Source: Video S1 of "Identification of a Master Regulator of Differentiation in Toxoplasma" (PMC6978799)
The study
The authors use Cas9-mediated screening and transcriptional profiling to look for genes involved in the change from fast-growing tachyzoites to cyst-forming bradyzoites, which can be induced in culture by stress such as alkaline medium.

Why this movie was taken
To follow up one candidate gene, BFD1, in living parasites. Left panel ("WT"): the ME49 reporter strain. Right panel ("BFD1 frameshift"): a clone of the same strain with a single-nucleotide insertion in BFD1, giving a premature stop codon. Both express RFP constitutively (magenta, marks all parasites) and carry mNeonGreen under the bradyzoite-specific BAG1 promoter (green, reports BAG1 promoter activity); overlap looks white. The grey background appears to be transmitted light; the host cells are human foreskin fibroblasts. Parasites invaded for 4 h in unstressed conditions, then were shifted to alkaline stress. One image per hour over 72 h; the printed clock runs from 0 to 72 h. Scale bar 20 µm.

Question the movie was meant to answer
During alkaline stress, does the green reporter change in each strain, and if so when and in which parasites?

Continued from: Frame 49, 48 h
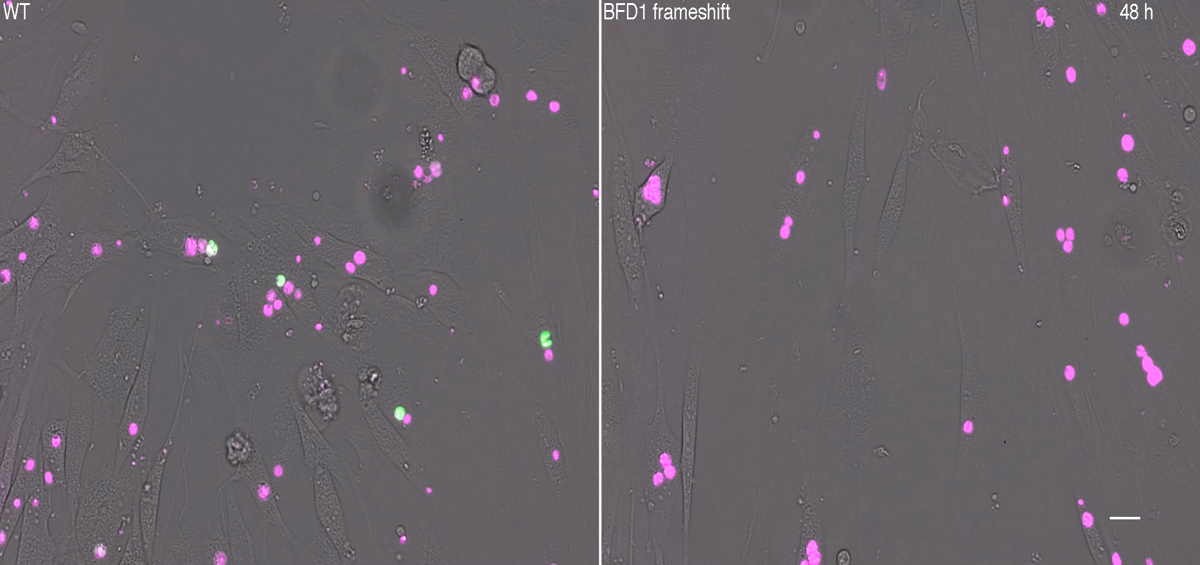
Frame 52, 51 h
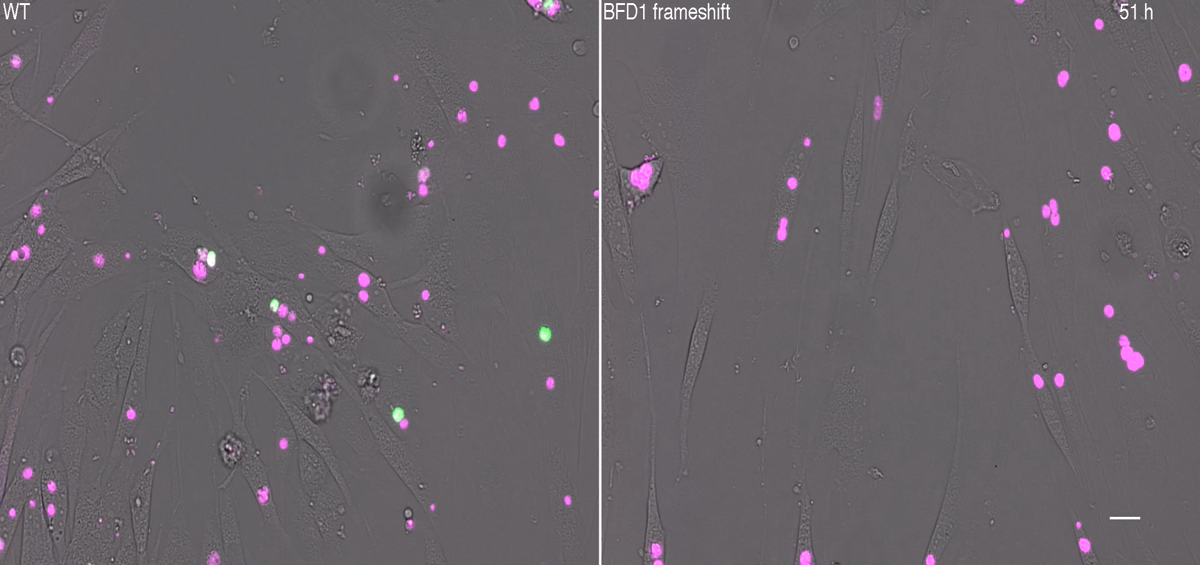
The wild-type bradyzoite programme holds in the four switched vacuoles and is being joined by a fifth. The rosette-like vacuole near the lower edge becomes whitish throughout by 49–50 h, brighter in reporter than any mutant body, before slipping to the field's edge, so this is probably a real later activation. Another reporter-positive group enters across the top edge at 50 h; it switched out of view, so it adds positives but no onset time. The vertical pair drifts about 30 µm apart, confirming separate vacuoles with different fates; the notch in its positive member disappears, probably through rotation.

The two-lobed wild-type host is gone as a ball by 49 h and its parasites fan out, still RFP-bright, favouring mitosis with flat respreading over death, although the thin daughters are not clearly visible.

All mutant parasites remain reporter-negative, about eighteen hours behind. In one spindle-shaped mutant host, a small RFP-marked body at the flank shrinks to fragments and almost vanishes by 51 h while its tip neighbour persists. That parasite probably died or was degraded, though leaving focus is possible.

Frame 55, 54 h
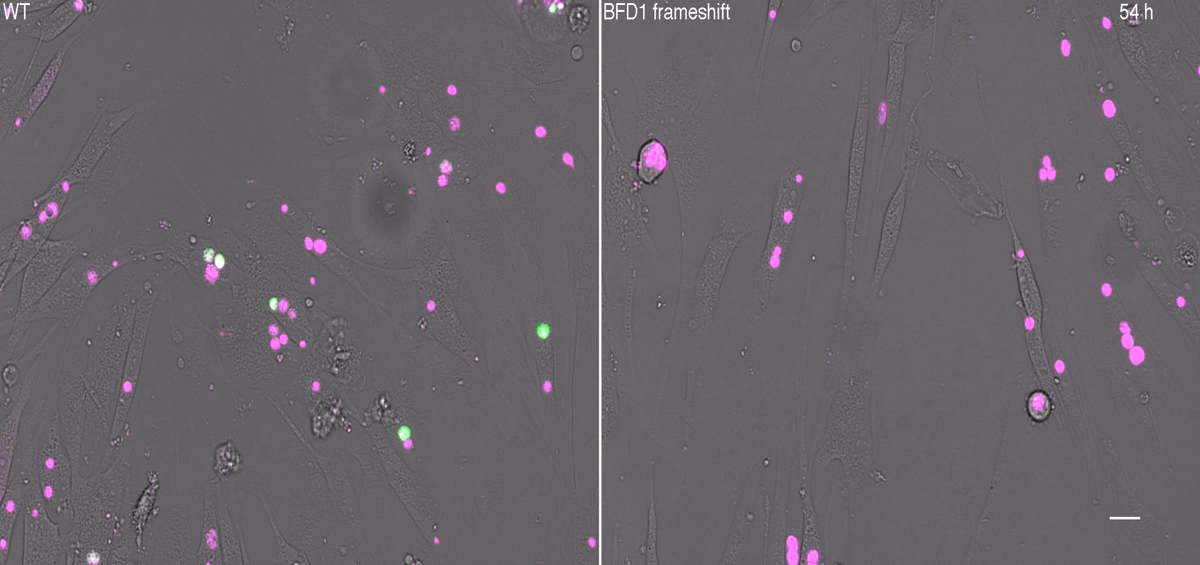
The wild-type bradyzoite programme persists in the four vacuoles that switched first and is reaching neighbours. In the row of three, the speckled pinkish middle body beside the positive end body becomes distinctly paler, nearly white, by 54 h. It is probably a late activation within the same cluster, but adjacent granules scatter light, so I leave it provisional. The whitish rosette at the lower edge moves back into view from 52 h and is still whitish, as expected of an activation that persists. In the group that entered at the top, the host has swollen into a clear balloon by 52 h and is probably lysing, yet its positives stay bright. Onset therefore looks staggered rather than synchronous.

All visible mutant vacuoles remain RFP-only, now about 21 h behind the first wild-type positive. Two of their hosts round up. One, already retracted around a large parasite cluster, becomes a refractile oval; another retracts roughly 90 µm, is a granular block at 53 h and a smooth ball by 54 h, carrying its parasites inward. Lost adhesion or mitosis could explain either. These parasites keep bright RFP without BAG1 output, so host rounding does not by itself trigger the reporter in the mutant.

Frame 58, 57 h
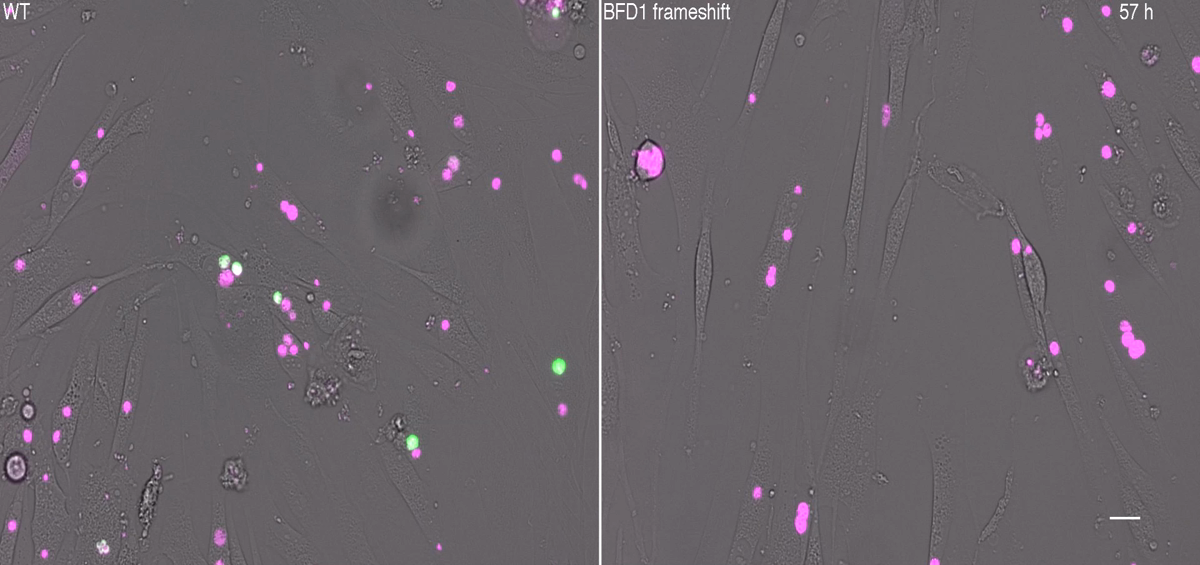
The wild type is still recruiting vacuoles to the bradyzoite programme, about a day after its first switch. The speckled middle body of the row is a real late activation: it turns progressively from whitish toward mNeonGreen by 57 h and stays so over smoother host cytoplasm, while the larger vacuole touching both positives remains RFP-only. Three adjoining vacuoles thus differ in timing or response. The original four keep their reporter. The whitish lower-edge rosette also stays positive, well above any mutant body, and resolves into about four bright lobes by 57 h, so a whole small family of parasites has probably switched together. A pale body in the upper cluster remains provisional.

Every visible mutant remains reporter-negative, 24 h behind the first wild-type positive, increasingly favouring a block over delay. The smaller rounded mutant host lasts until 56 h, then collapses by 57 h into granular debris with only RFP fragments, so it was dying, not dividing. A flat fibroblast slides past a neighbouring spindle-shaped host and carries one vacuole roughly 50 µm along its flank, while the small parasite inside the spindle stays near its tip. This is host migration rather than transport within one cell.

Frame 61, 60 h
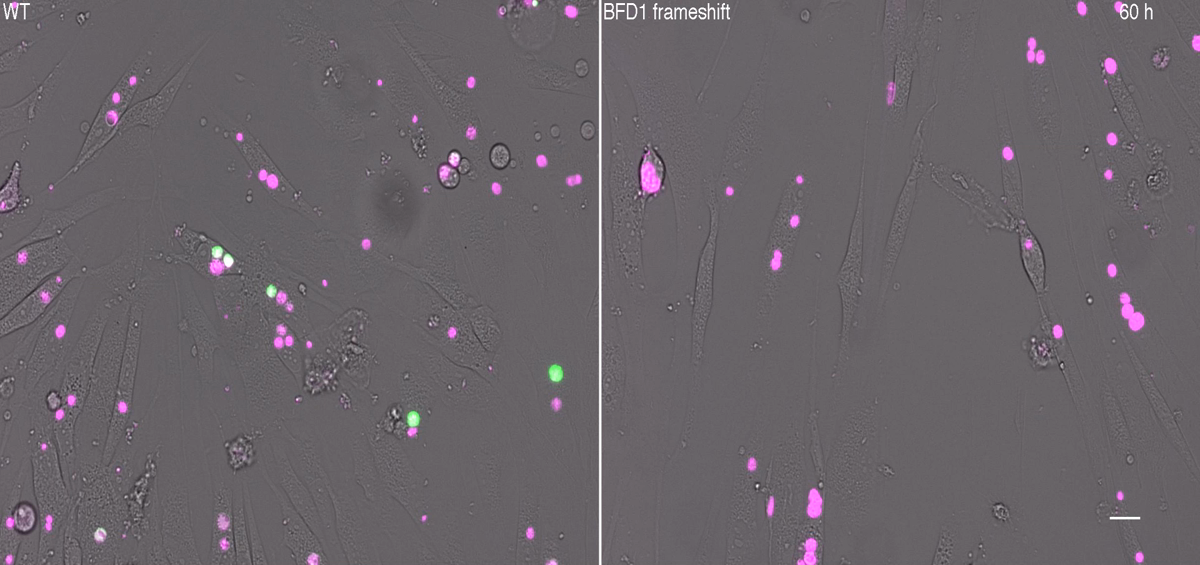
The wild-type bradyzoite programme is being maintained. The original four vacuoles, the late activator in the row and the lower-edge vacuole keep their BAG1 reporter, while the RFP-only vacuole touching two of them still does not switch. The lower-edge vacuole turns into a ring by 60 h, its rim reporter-rich around an RFP-tinted centre, probably parasites arranged around a core. The pale body in the upper cluster remains unresolved because its host rounds by 59 h and now refracts light around it. An apparently parasite-free cell also rounds nearby, so visible infection is not required for rounding.

Mutant parasites remain RFP-only, including a large group entering at the lower edge, 27 h behind the first wild-type positive. The large cluster's rounded host becomes a pointed oval by 60 h, perhaps starting to respread, and its parasites keep their RFP. The flat fibroblast beside the spindle-shaped host keeps sliding past it, taking its vacuole on beyond the spindle's tip, while the small parasite inside the spindle stays with its own host.

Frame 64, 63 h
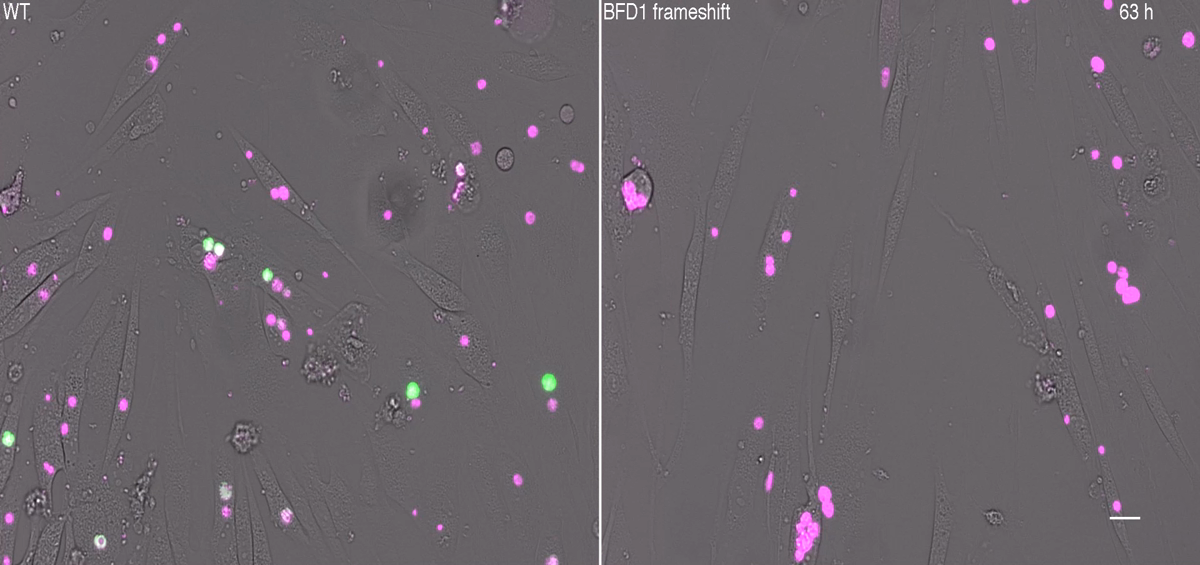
The wild type is still adding to its BAG1-expressing population, although host loss is mounting. All six tracked positives, including the lower-edge ring, keep their reporter, and another enters at the left edge from 62 h, having switched out of view. Near the lower edge, the upper of two adjacent bodies changes from speckled pink toward whitish over three hours while its neighbour stays mainly RFP-marked; this is probably another late, patchy activation, but it is granular and needs to persist. The rounded host in the upper cluster collapses by 63 h into debris and RFP fragments, so it was dying, and its pale body cannot be scored.

The mutant remains RFP-only, 30 h behind. A large, many-lobed mass enters below inside a contracted host, probably several tightly packed vacuoles that grew without activating BAG1. The retracted cluster's host stays refractile as its parasites bulge to one side, perhaps through a weakening cortex. The spindle-shaped host elongates past the debris and carries its small parasite about 120 µm.

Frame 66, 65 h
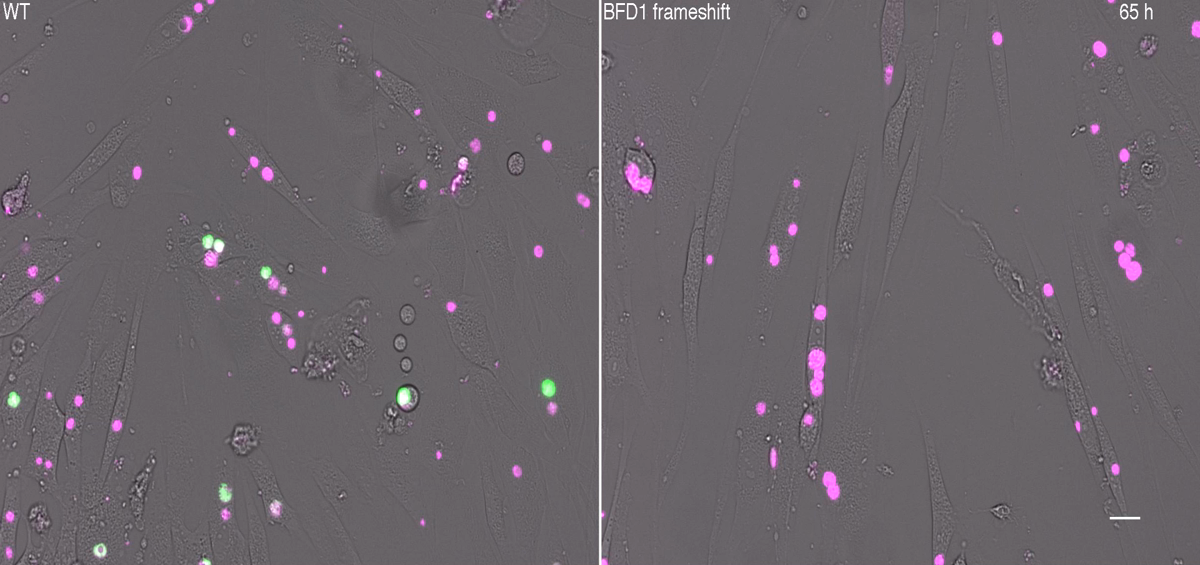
The wild type is still adding to its bradyzoite population. In the late candidate near the lower edge, the upper body shifts from whitish to clearly mNeonGreen-dominated by 65 h while its neighbour stays mainly RFP-marked, so this is a real late activation, about 30 h after the first. Switching does not protect the host. The fibroblast around the lower pair's early positive narrows to a granular spindle at 64 h, then becomes a refractile ball with three smooth spheres strung along its former axis, probably blebs or remnants of its retracting process. The vacuole keeps its reporter; its RFP-only neighbour is no longer distinct.

The mutant stays RFP-only, 32 h behind. As the contracted host of its many-lobed mass surges along a thin process and elongates, the mass opens into a file of several vacuoles. The largest is rosette-like, probably many parasites from repeated division, so extensive growth under stress still produces no detectable BAG1 reporter without intact BFD1.

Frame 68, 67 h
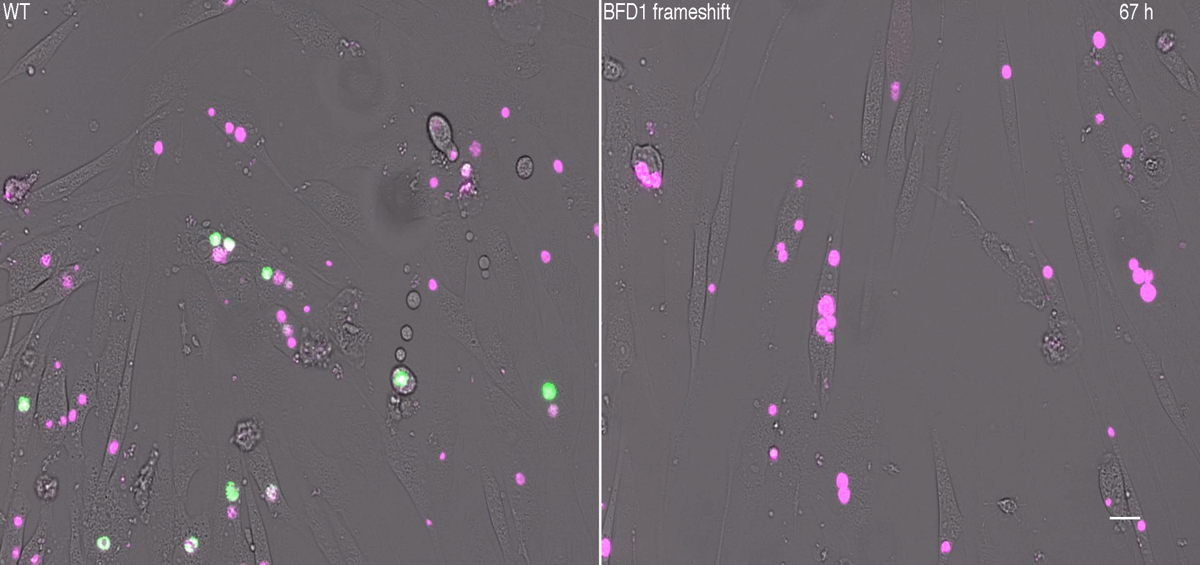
The wild type holds its bradyzoite programme, including in the late activator near the lower edge, which stays mNeonGreen-dominated beside its RFP-marked neighbour. Another reporter-positive vacuole moves in across the lower edge, having switched out of view, and a speckled body nearby is turning pale but is not yet clear. About nine positives are now in the field. Host decline continues: the rounded fibroblast holding the lower pair's early positive stays a ball, with the same three large spheres and a smaller one still lined up along its former axis, consistent with a process that beaded as it retracted. The vacuole inside keeps its reporter about as bright and as large as before. A second infected spindle-shaped host rounds between 66 and 67 h, with an RFP-marked parasite at its tip.

The mutant stays RFP-only, 34 h behind. The fibroblast carrying the large file advances about 35 µm and pulls in its rear, packing the trailing vacuoles against the rosette. This again shows that host movement shapes clusters, while the lobed rosette still favours growth without BAG1 activation.

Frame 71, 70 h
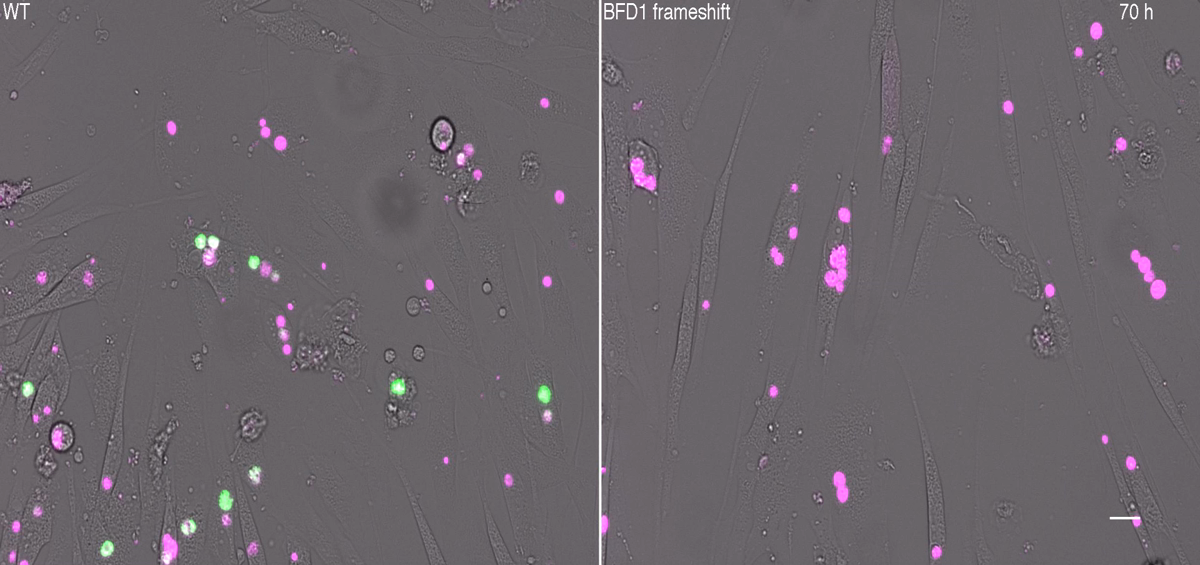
The wild type keeps its bradyzoite programme and is now recruiting parasites that had lagged beside early positives. The vertical pair's lower member, RFP-only while its partner was positive for over a day, turns steadily whiter and is clearly pale by 69–70 h. The small end body in the first positive's file also pales, as does the middle of a nearby trio. The large vacuole touching two positives shows whitish streaks by 70 h, though glare from its bright neighbours could add to this. The speckled pale body near the lower edge now shows definite mNeonGreen, about the tenth clear positive.

Host cells fail meanwhile. The rounded fibroblast around the lower pair's early positive loses its smooth outline by 68 h and becomes granular debris, so it was dying; its spheres scatter, consistent with detached blebs. The vacuole inside stays brightly positive, although stable mNeonGreen does not prove viability. Near the left edge another infected host rounds by 68 h, sweeping in RFP-only parasites.

The mutant stays RFP-only, 37 h behind. One parasite loses nearly all its RFP by 68 h, leaving a pale refractile shell, so it probably lysed rather than activated BAG1. The rosette's edge becomes scalloped, resolving individual parasites and strengthening the case for repeated division without the switch. A clump of four opens into a row, probably because its host is stretching.

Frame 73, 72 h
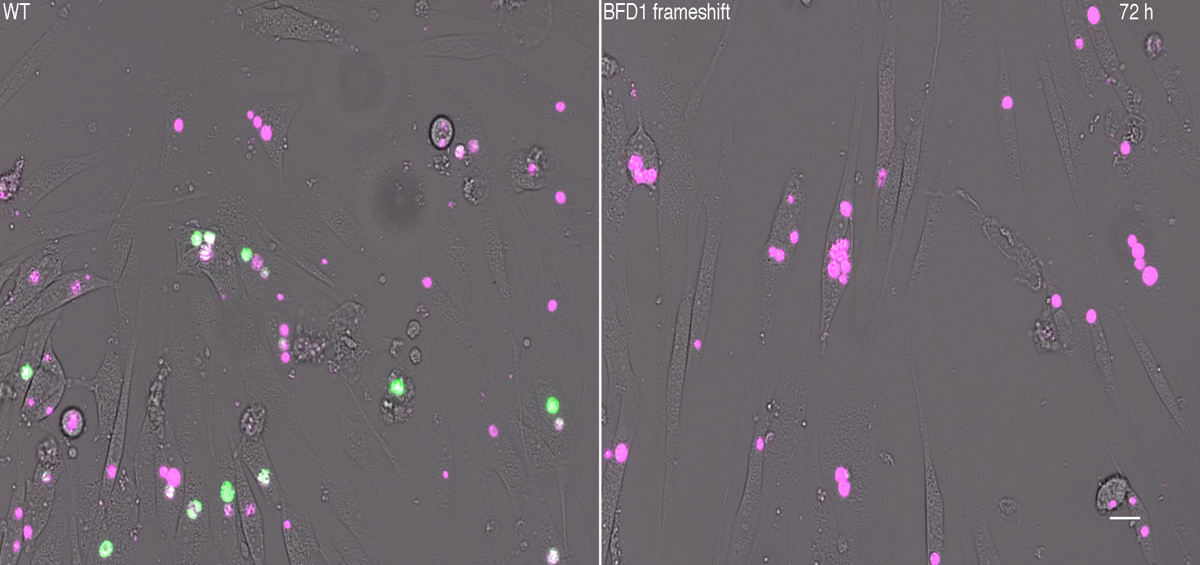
By 72 h the wild type is a mixed population in which the programme is still spreading: about eleven vacuoles express BAG1 strongly and about five more weakly, while others nearby remain RFP-only. Late responders now include neighbours that resisted for more than a day. The vertical pair's lower member is nearly white, roughly 35 h after its partner. The large seamed vacuole that touched two positives is streaked whitish across its full width, so all three of that row now carry reporter. In the first positive's file the small end body becomes reporter-dominated while the body between the two positives stays RFP-marked, so shared stress does not set a common onset. The speckled vacuole near the lower edge keeps its mNeonGreen, whitish bodies enter at the lower edge, and the positive in host debris persists.

No visible mutant has reporter, 39 h after the first wild-type activation. Its rosette resolves into several round lobes, so I cannot exclude clustered vacuoles rather than one clone. The host of the large cluster now looks flatter and pointed, so it may be respreading. A parasite moves roughly 100 µm along with a spindle-shaped fibroblast.

BFD1 therefore appears necessary for detectable BAG1 induction here, probably through transcriptional control, but not for survival or growth under stress. One clone and one reporter cannot show whether BFD1 acts directly on BAG1, or whether these vacuoles build cyst walls; restoring BFD1 would test causality.

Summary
Toxoplasma divides inside vacuoles within host cells; under stress, some tachyzoites become slow-growing, cyst-forming bradyzoites. Here the BAG1 promoter drives mNeonGreen as one readout of that switch. At 0 h both strains are mostly single, RFP-marked parasites. For about 30 h both enlarge and probably divide without detectable reporter. Wild-type vacuoles then switch one by one: the first is pale from 31 h and convincing by 33–36 h, and three more follow by 36 h. These four intensify through 48 h. A fifth, near the lower edge, turns from about 45–50 h, another at 54–57 h and another around 63–65 h. From about 67 h lagging neighbours of early positives begin to turn too. With vacuoles that entered already positive, about eleven express BAG1 strongly and about five weakly at 72 h, while others remain RFP-only. Mutant vacuoles enlarge, some into lobed groups, but stay reporter-negative. Meanwhile fibroblasts migrate, carrying vacuoles and reshaping clusters, and some round up and disintegrate in both cultures, probably from stress, infection or both.

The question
The reporter changes only in the wild type, and only in a subset of vacuoles. It is absent at 0 h, first credible at 33 h, clear in four vacuoles and emerging in a fifth at 48 h, present in six tracked ones at 60 h, and in about sixteen at 72 h, some weak and some having switched out of view. No visible mutant parasite becomes positive, 39 h after the first wild-type activation. The movie answers the question clearly for these two fields. It answers only partly why: the result fits BFD1 being needed for BAG1 induction, as other work describes it as necessary and sufficient for bradyzoite formation (PMC11697163), but one clone, without complementation, cannot exclude another mutation or a much longer delay. BAG1 alone does not show complete differentiation or cyst-wall formation.

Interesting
First, touching wild-type vacuoles, probably sharing a host, switch at very different times: at 60 h two positives adjoin an RFP-only one, which whitens only at about 69–72 h, and one partner lags its neighbour by roughly 35 h. Non-switching at one time is therefore often delay. In other work BFD1 and BFD2 reinforce each other (PMC13071378), so small differences in parasite state could set when that loop fires. I am confident of the staggered timing, not its cause. Imaging tagged BFD1 with a cell-cycle reporter before onset would test this.

Second, some positives lose RFP as mNeonGreen rises: the vertical pair's positive dims markedly in RFP between 35 and 47 h, and the lower pair's between 36 and 51 h, whereas the row's end vacuole stays bright in both to 72 h. The supposedly constitutive RFP may fall as bradyzoite transcription takes over in some parasites. I am moderately unsure, because the display saturates. Raw single-channel traces, and RFP under another promoter, would distinguish these.

Third, mutant vacuoles grow large without switching, so BFD1 loss may uncouple stress sensing from differentiation while leaving growth possible. Their median RFP-marked body area roughly triples in 33 h, at least matching the wild type, and one vacuole resolves into four lobes at 40 h. I am fairly confident of growth, less so of parasite number, because host movement packs vacuoles together. Counting parasites per vacuole with vacuole-membrane and daughter-bud markers, in mutant and BFD1-restored strains, would test this.

